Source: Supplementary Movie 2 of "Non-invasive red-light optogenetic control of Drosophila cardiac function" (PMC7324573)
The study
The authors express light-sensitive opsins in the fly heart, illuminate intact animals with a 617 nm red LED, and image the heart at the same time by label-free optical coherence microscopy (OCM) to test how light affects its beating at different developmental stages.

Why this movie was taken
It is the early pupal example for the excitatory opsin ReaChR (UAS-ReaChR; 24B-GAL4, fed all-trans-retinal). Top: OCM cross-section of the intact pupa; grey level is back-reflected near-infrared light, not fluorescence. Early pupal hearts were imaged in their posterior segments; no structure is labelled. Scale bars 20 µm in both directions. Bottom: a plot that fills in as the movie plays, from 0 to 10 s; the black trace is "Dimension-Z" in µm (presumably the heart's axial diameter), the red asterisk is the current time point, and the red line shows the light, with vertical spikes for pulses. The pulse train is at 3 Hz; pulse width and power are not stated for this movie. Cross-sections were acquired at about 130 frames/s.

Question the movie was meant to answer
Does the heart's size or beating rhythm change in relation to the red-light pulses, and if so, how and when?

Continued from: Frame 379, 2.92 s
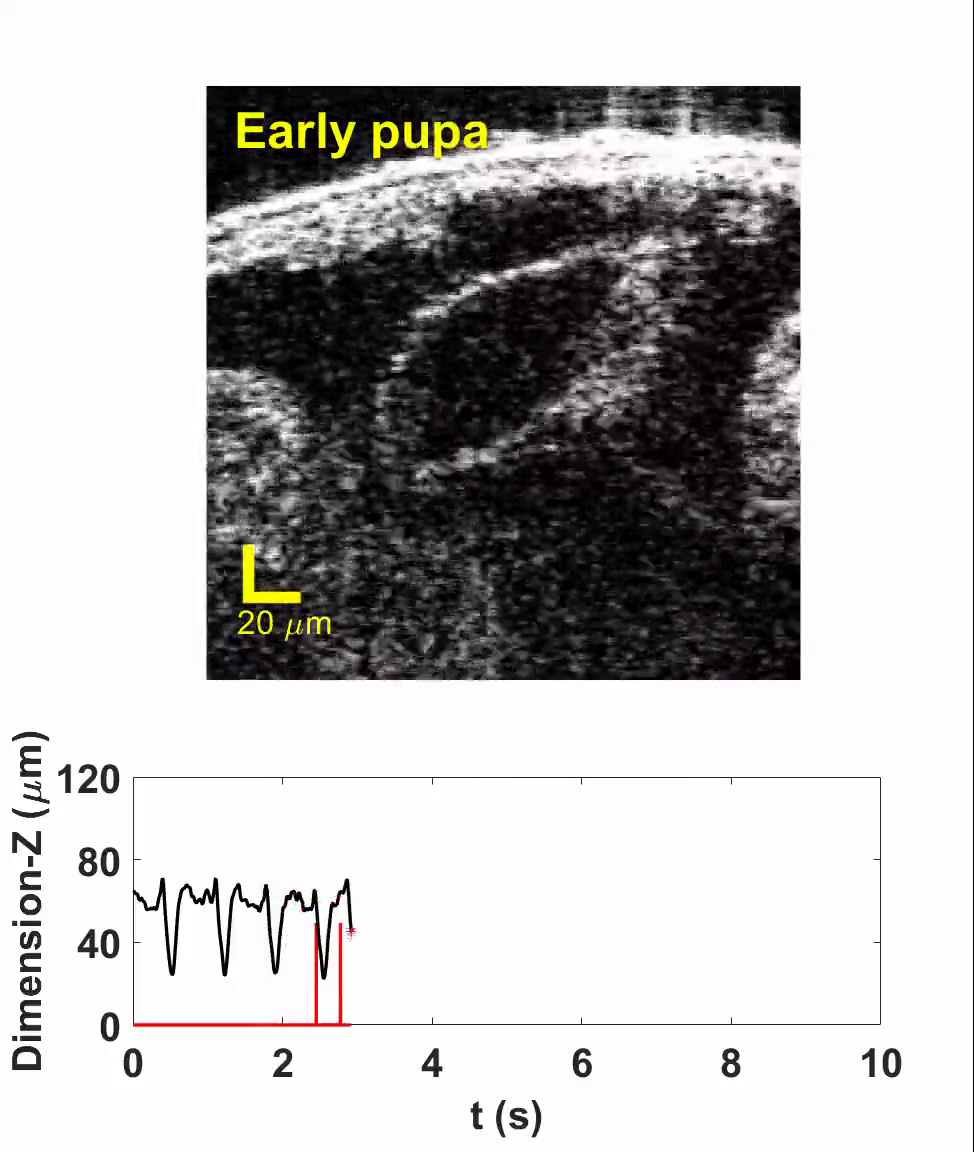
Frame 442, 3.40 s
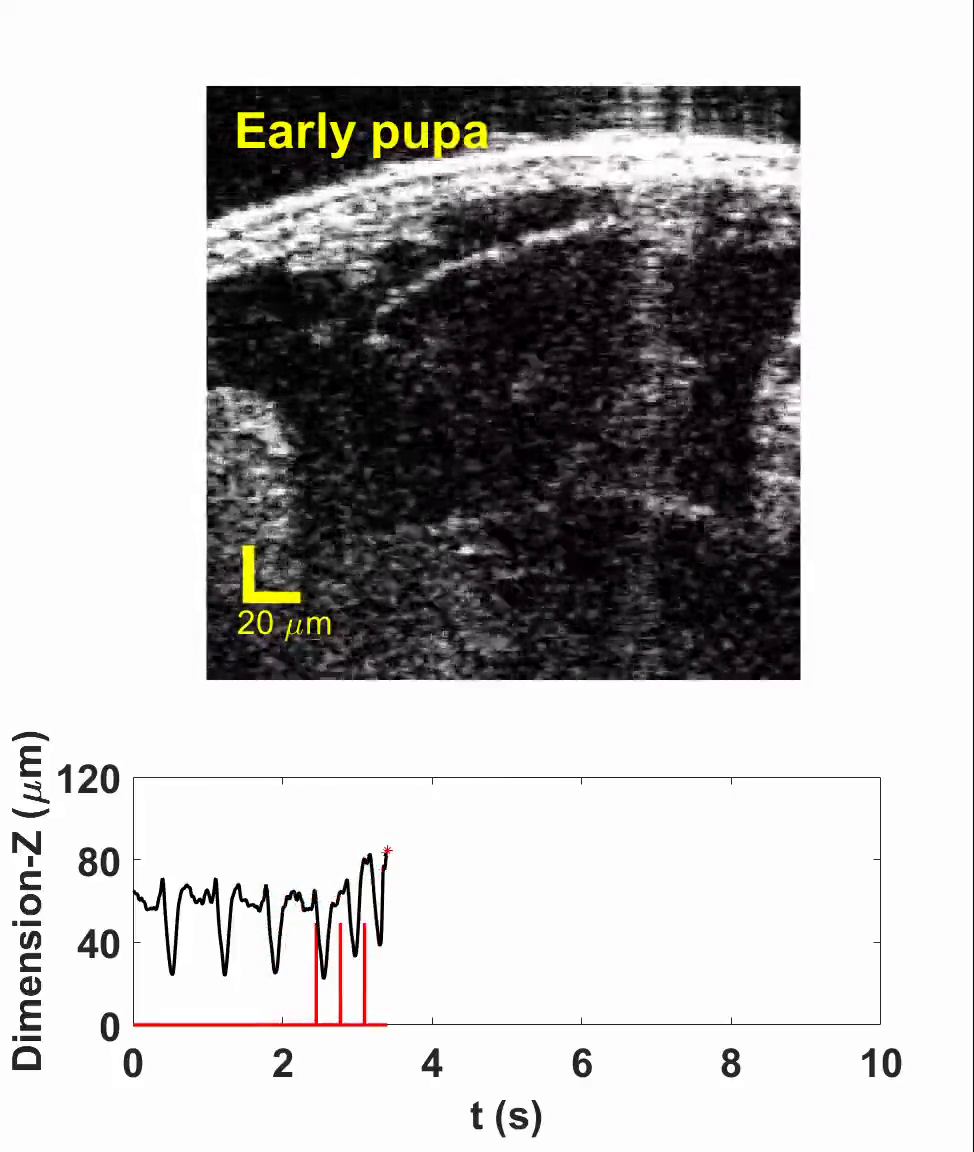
The heart now appears to follow the light: the third pulse, near 3.10 s, is followed by a second early beat. The first early contraction bottoms at about 33 µm near 2.98 s, and the next at about 38 µm near 3.30 s. That interval of just over 0.3 s matches the 3 Hz train, against 0.64-0.7 s natively. Both minima come about 0.2 s after a pulse, whereas the beat at 2.55 s bottomed only 0.1 s after its pulse, consistent with a native beat already under way. The constant delay favours capture, with ReaChR current bringing cardiomyocytes to threshold each time, though two beats are few.

The tube also measures larger, reopening to about 80 µm before the third pulse and to 84 µm by 3.40 s, and closing by only about half. The tissue around it changes too. The granular mass fades from the ventral wall, the rounded mass no longer fills the vacated space at full contraction, and a bright layer appears beneath the heart and rises several micrometres with each beat. The fat body beside the tube also starts to slide outward. The pupal surface barely moves, so internal tissue is probably shifting through the section. 24B-GAL4 also drives the opsin in muscle, so light-driven body-wall contraction could pull a wider part of the heart into view, distend the tube, or both. More inflow or incompletely reloaded calcium stores could contribute, but the change in section makes size hard to read as contractility.

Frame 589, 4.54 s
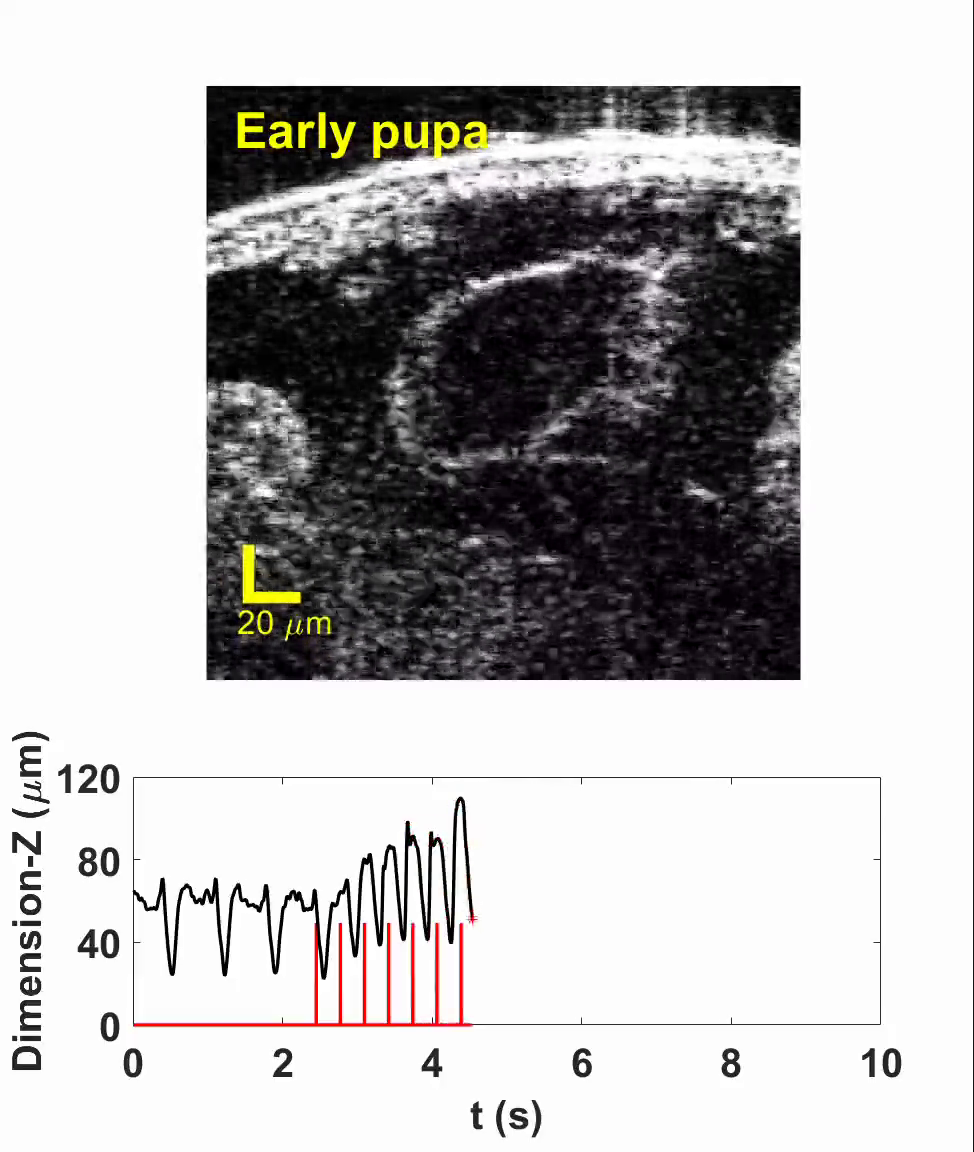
The red light has now taken over the heart's rhythm. Each further pulse, at about 3.42, 3.74, 4.07 and 4.39 s, is followed by one contraction, with minima near 3.60, 3.93 and 4.25 s and the latest closure under way. The minima stay about 0.32 s apart and 0.2 s behind the pulses, which chance native beats at 1.4 Hz could hardly reproduce. ReaChR current therefore very probably brings the cardiomyocytes to threshold each time, and they recover excitability before the next pulse.

The tube still closes only to about 40 µm, but that limit has levelled off, while its reopened size climbs from about 87 to 90-98 µm and then 110 µm, though the faint ventral wall makes the largest values uncertain. No contraction weakens from beat to beat, so progressive calcium depletion looks unlikely.

The surrounding tissue keeps shifting as the tube enlarges: the fat body beside it has moved outward by about 12 µm, the granular mass is largely gone even when the tube is small, and the bright layer beneath still bobs with each beat. Body-wall muscle expressing the opsin probably moves or deforms the abdomen. The larger tube may therefore be a wider stretch of heart as well as a fuller one, and the movie cannot separate these.

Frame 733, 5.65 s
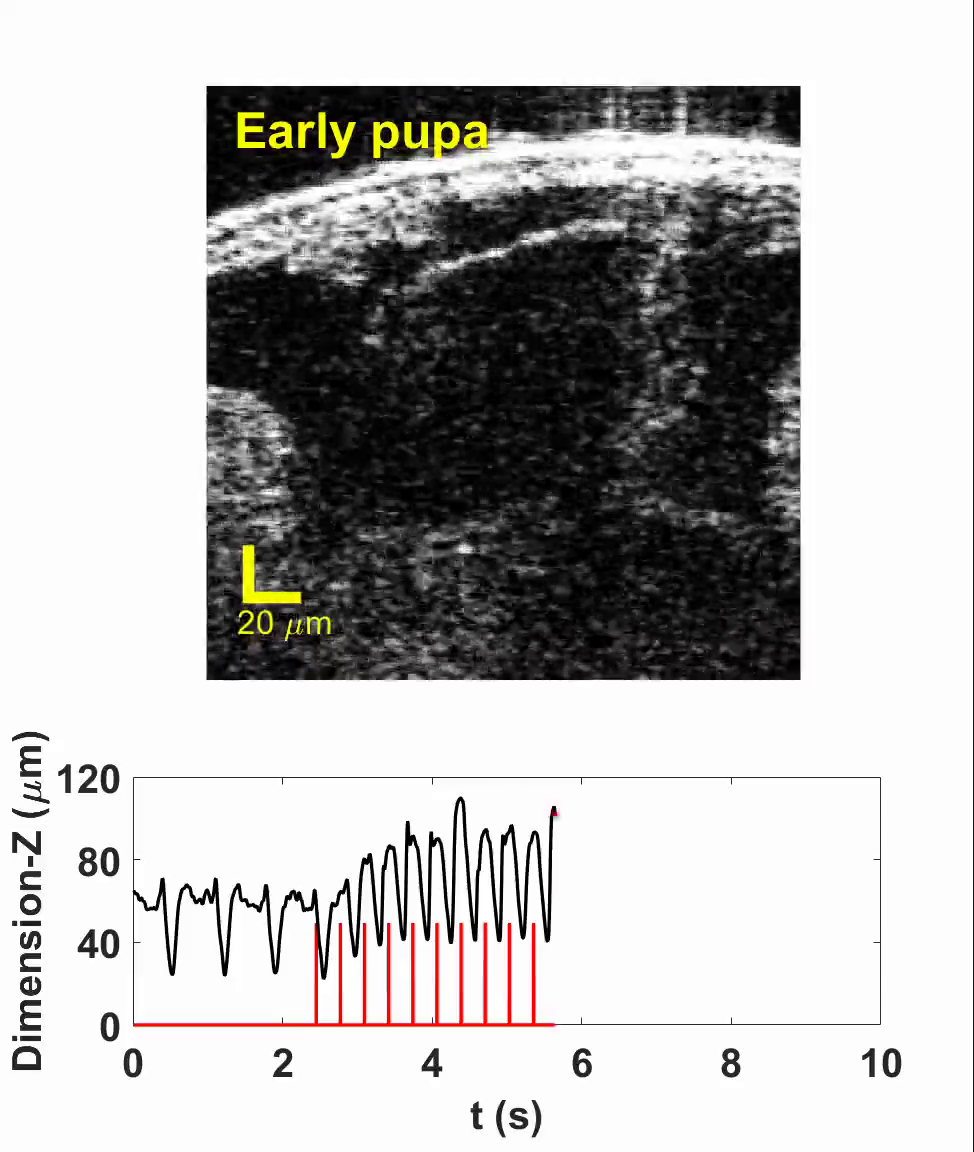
The heart has settled into steady one-to-one pacing: the pulses near 4.71, 5.03 and 5.36 s each produce one contraction, with minima near 4.90, 5.22 and 5.55 s. The wall starts inward about 0.07-0.08 s after each pulse and closes fully about 0.2 s after it. This repeatable delay fits ReaChR depolarisation followed by calcium entry and release and then shortening, with no sign of missed beats.

Each minimum stays near 40-42 µm, so the cardiomyocytes probably clear and reload enough calcium for the same contraction each cycle. Reopening takes only about 0.1 s, leaving almost no resting pause before the next pulse.

The previous peak of 110 µm was not sustained; fillings fell back to 94-97 µm, although the latest reaches about 106 µm with an indistinct ventral wall. The enlargement has therefore probably plateaued, and the outward slide of the neighbouring fat body has slowed with it, as expected if both follow a sustained shift of the abdomen. A thin strand running sideways from the ventral wall during contraction may be alary muscle or other suspensory tissue that helps pull the heart open.

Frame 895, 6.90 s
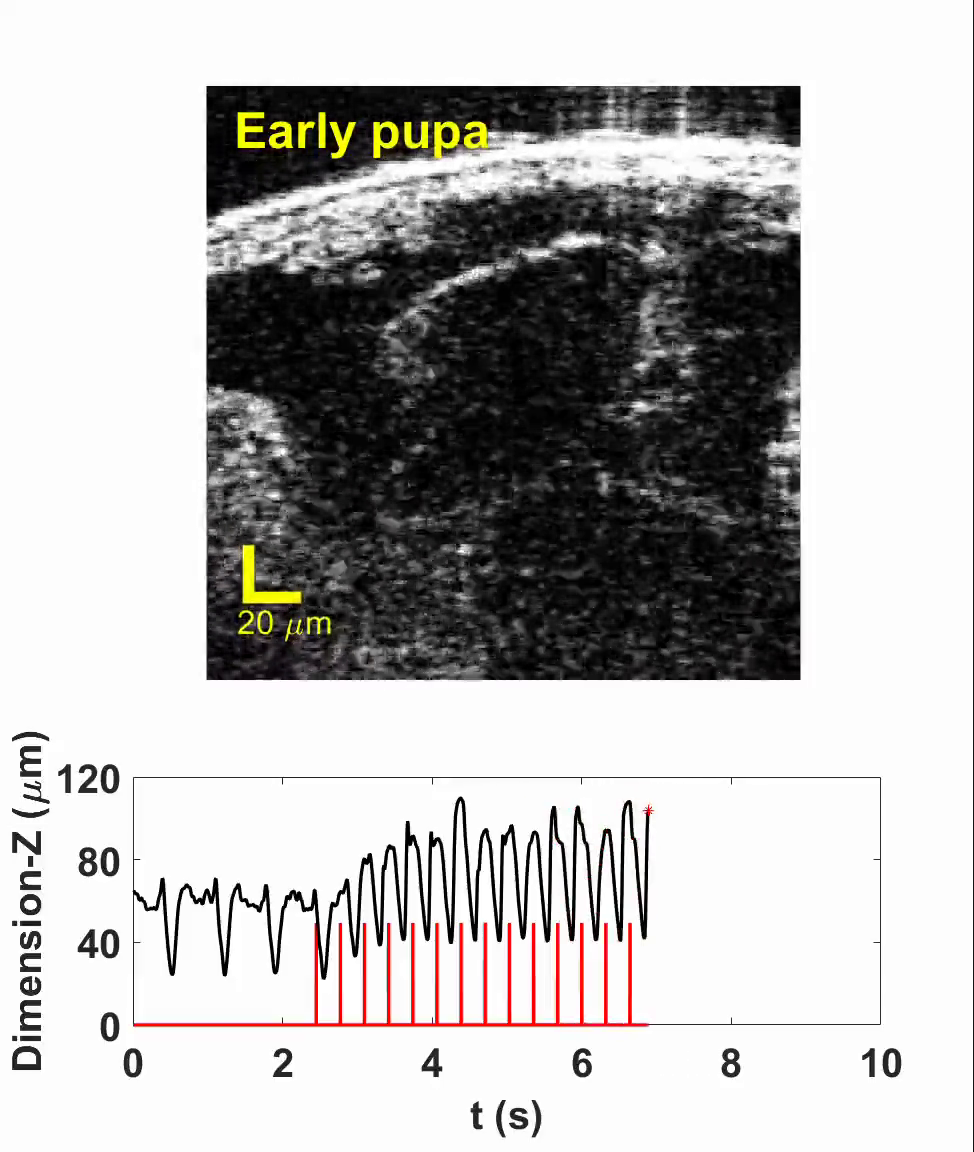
The heart stays locked to the light. The four pulses near 5.68, 6.00, 6.32 and 6.65 s each yield one contraction, again about 0.2 s later, and the tube is now reopening from the minimum near 6.84 s. ReaChR-driven cardiomyocytes have thus followed every pulse for about 4 s without a dropped beat, so each pulse probably arrives after excitability has recovered.

The contraction endpoint barely varies, at about 41-42 µm, while the filled size ranges from about 94 to 108 µm with no further climb, which supports a plateau. The neighbouring fat body also stays displaced and the granular mass stays out of view, so the altered section persists with the pacing.

In the larger fillings, size usually peaks before or at the pulse and falls to a shoulder near 90 µm before the collapse, rather than swelling just before it as in native beats. Neighbouring segments may therefore be activated more nearly together by light, weakening the filling wave, though recoil, inflow or the different stretch of heart in section could also change the shape. That reading is tentative: the current value is about 104 µm, yet the dorsal and lateral walls are still drawn inward and the ventral wall is faint, with the bright deep layer close beneath it.

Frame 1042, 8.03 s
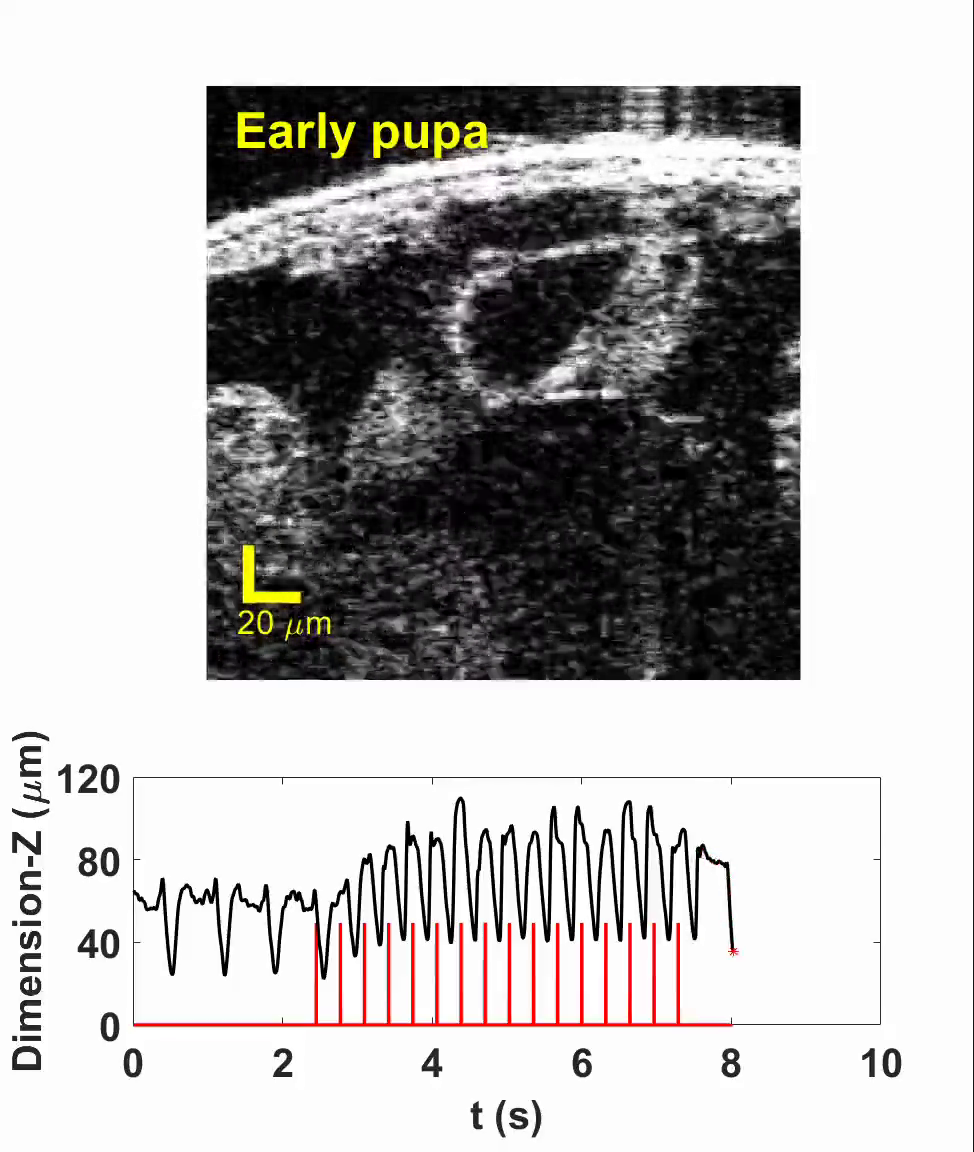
The light stops, and the heart leaves the paced rhythm at once, then fires on its own. The last pulses, near 6.98 and 7.31 s, each yield a contraction to about 41 µm roughly 0.2 s later. At 7.84 s, when the next 3 Hz contraction would have been nearly complete, the tube is still wide open at about 80 µm. The fast rhythm therefore needs each pulse; it is not a lasting acceleration of the pacemaker.

The tube then collapses from about 78 to 36 µm by 8.03 s, at least 0.52 s after the last minimum. The native pacemaker has probably resumed, without overdrive suppression and slightly early, perhaps because residual ReaChR current or stretch aids depolarisation.

The tissue around the heart starts to return at the same time. Between about 7.6 and 7.9 s the tube drifts from 87 to 78 µm while the bright deep layer leaves the section and a strand beside the ventral wall rises. As the contraction starts, the rounded and granular masses are back, though the neighbouring fat body is still displaced. The larger resting size thus fades with the shift, as expected if relaxing body-wall muscle lets the abdomen settle. The deeper closure may partly reflect that change of section. This unlit beat lacks a clear preceding swelling, which weakens my link between that loss and light-synchronised segments.

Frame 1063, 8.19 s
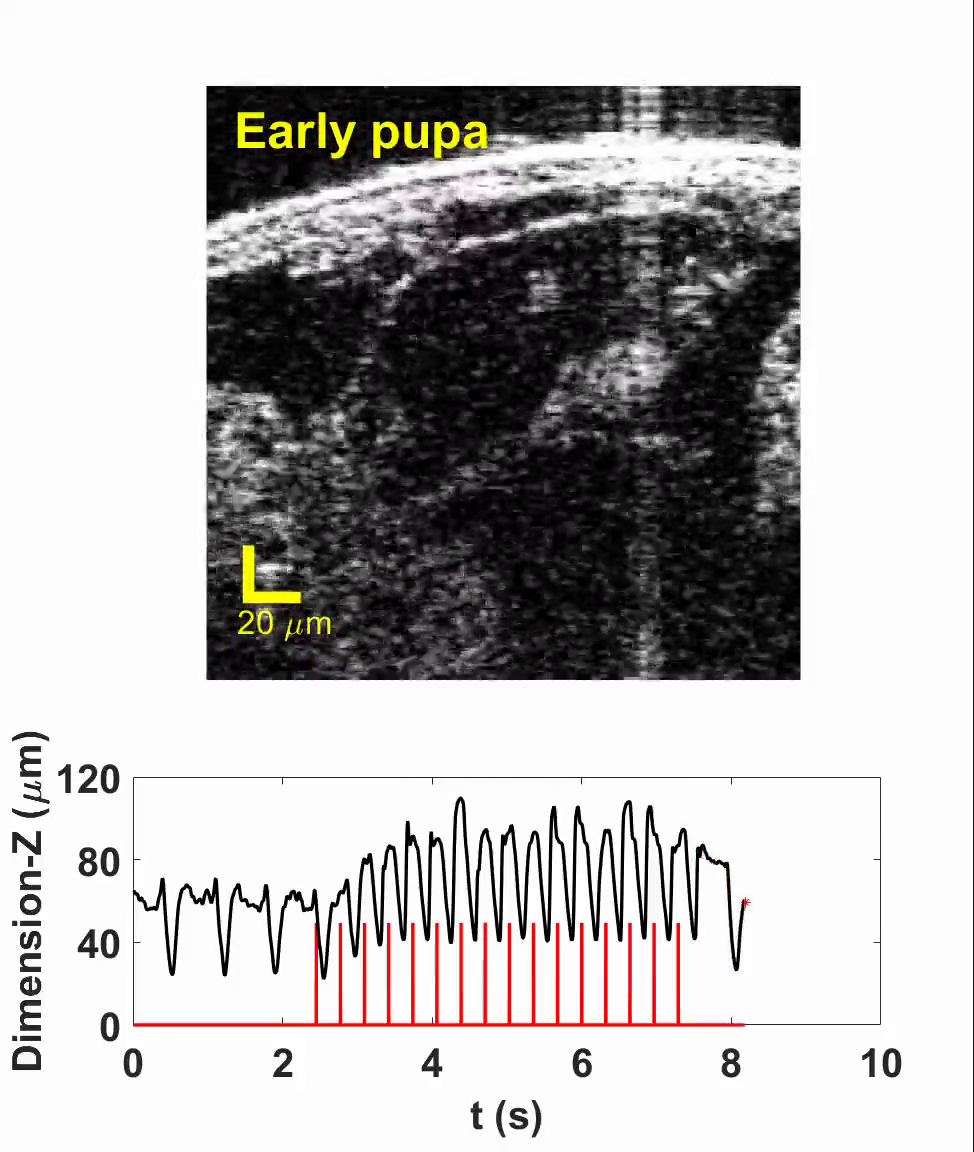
The heart completes its first unlit beat and relaxes, with contraction depth close to its native level. The tube bottoms at about 27 µm near 8.07 s, against 41 µm during pacing and 24 µm before light. The longer pause probably gave the cardiomyocytes more time to reload calcium, but the native surroundings are also back in section, so the shallower paced endpoint need not mean weaker shortening.

This minimum follows the last paced one by about 0.56 s, so the pacemaker fires somewhat earlier than its native 0.64-0.7 s interval, with no post-pacing silence.

The tube reopens quickly to about 52 µm by 8.14 s, then slows to 60 µm as the dorsal and lateral walls move outward. That is near its original resting size, even though the neighbouring fat body has only partly returned. A small scatterer, about 10 µm wide, appears in the lumen for a few hundredths of a second, as similar flecks did during refilling near 1.45 and 2.00 s. They may be hemocytes carried in with inflowing hemolymph, although an ostial or valve flap briefly crossing the section could look the same.

